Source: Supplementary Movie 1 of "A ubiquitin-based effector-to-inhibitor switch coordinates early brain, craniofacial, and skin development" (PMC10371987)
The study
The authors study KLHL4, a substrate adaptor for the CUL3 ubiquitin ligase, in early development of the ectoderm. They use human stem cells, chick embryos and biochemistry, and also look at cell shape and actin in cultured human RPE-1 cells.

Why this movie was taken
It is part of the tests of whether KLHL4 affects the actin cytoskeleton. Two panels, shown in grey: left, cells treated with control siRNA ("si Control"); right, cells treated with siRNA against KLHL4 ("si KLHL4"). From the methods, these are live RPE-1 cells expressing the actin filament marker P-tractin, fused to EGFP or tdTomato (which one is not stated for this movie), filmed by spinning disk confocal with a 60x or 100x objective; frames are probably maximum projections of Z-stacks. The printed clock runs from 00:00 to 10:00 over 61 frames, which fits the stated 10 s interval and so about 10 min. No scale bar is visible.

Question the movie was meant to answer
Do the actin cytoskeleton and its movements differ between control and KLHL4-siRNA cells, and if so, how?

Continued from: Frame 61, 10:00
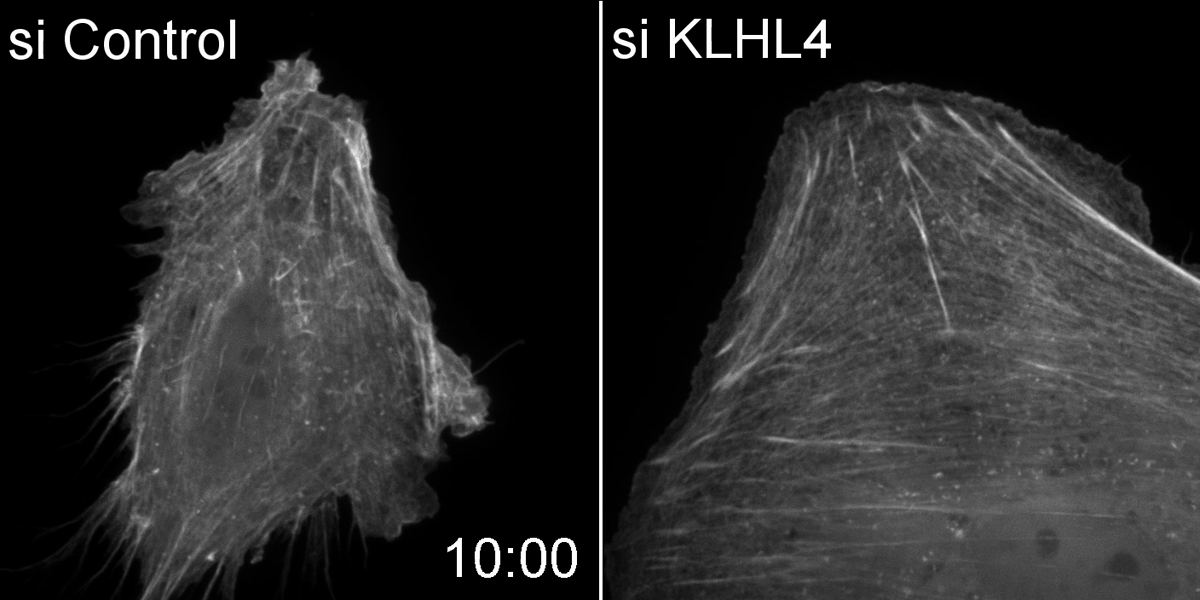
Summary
RPE-1 cells shape their edge by balancing Arp2/3-driven protrusion against actin disassembly and myosin II pull on anchored bundles. P-tractin reports filament density, so Rac, Arp2/3 and tension are inferred here.

The control cell remakes its margin continually. Its bright actin cluster breaks up by 01:00, regroups by 02:00 and disperses by about 04:20, and a rounded flank lobe forms by 02:00 and flattens by about 02:30. A run of flank sheets advances to 04:20 and collapses into folds by 05:30. Protrusion restarts at the tip and flank from about 06:50, and collapsing rims there settle as cables that later dim. By 10:00 the tip has advanced and one flank has retracted, leaving long spikes, probably retraction fibres, so the cell is probably migrating.

The KLHL4-siRNA cell keeps its long bundles aligned and nearly in place. Its smooth lamellipodium gains about 60% of its final spread beyond the edge cable by 04:40, pauses until about 07:00, then steps out again until about 08:40. Small, brief folds in the first two and a half minutes and near 09:40 show that it can still ruffle.

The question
The movie answers partly. The two cells clearly differ. The control cell has slender fibres, ruffles and spikes and reshapes within tens of seconds (00:00, 02:00, 05:30, 08:00). The KLHL4-siRNA cell has dense, aligned bundles that stay in register from 00:00 to 10:00, with one stepwise, persistent lamellipodium. The interior actin pattern stays correlated at about 0.84 after one minute and 0.65 after five, against 0.60 and 0.25 in the control, partly because the control cell also moves. Reduced KLHL4 is therefore associated here with more stable, bundled actin and less ruffling.

With one cell per condition, the movie cannot show that KLHL4 loss is the cause. Differences in spreading, polarity or migration state could explain the contrast. Probe level could too: F-tractin, another actin probe, can bundle actin and slow migration at high expression (PMC11809415), and whether P-tractin does so is not tested here. Knockdown level, rescue, a substrate and Rho or Rac activity are not shown.

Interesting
1. The control cell's nucleus shifts toward the tip by roughly two-fifths of its length, and most of this shift comes before 06:50, while the tip itself is stalled. The KLHL4-siRNA cell's nucleus barely moves. KLHL4 might support migration or nuclear positioning. The shift is clear, but its link to KLHL4 is weak. Tracking labelled nuclei in many cells, with siRNA-resistant KLHL4 as rescue, would test it.

2. Straight fibres crossing the control nucleus are mostly lost by about 04:00, then a bundle strengthens along one nuclear edge, is bright from about 07:00 to 09:00 and dims by 10:00. Short rods around the nuclear rim also rearrange and become sparser. The loss could be disassembly of a perinuclear actin cap as the nucleus moves; I am confident of the change but not the identity, because a projection cannot separate fibres above and below. Z-resolved imaging with formin or myosin II inhibition could distinguish them.

3. The KLHL4-siRNA cell's edge cable draws slightly inward until about 05:00, becomes more internal as the lamellipodium spreads past it, and narrows by roughly 25-40%. The narrowing remains when judged against the dimming cell body, so bleaching alone is unlikely. Local protrusion may relieve tension there, or the cable may be compacting; my confidence in either cause is low to moderate. Laser cutting of the cable and traction force microscopy would test this.

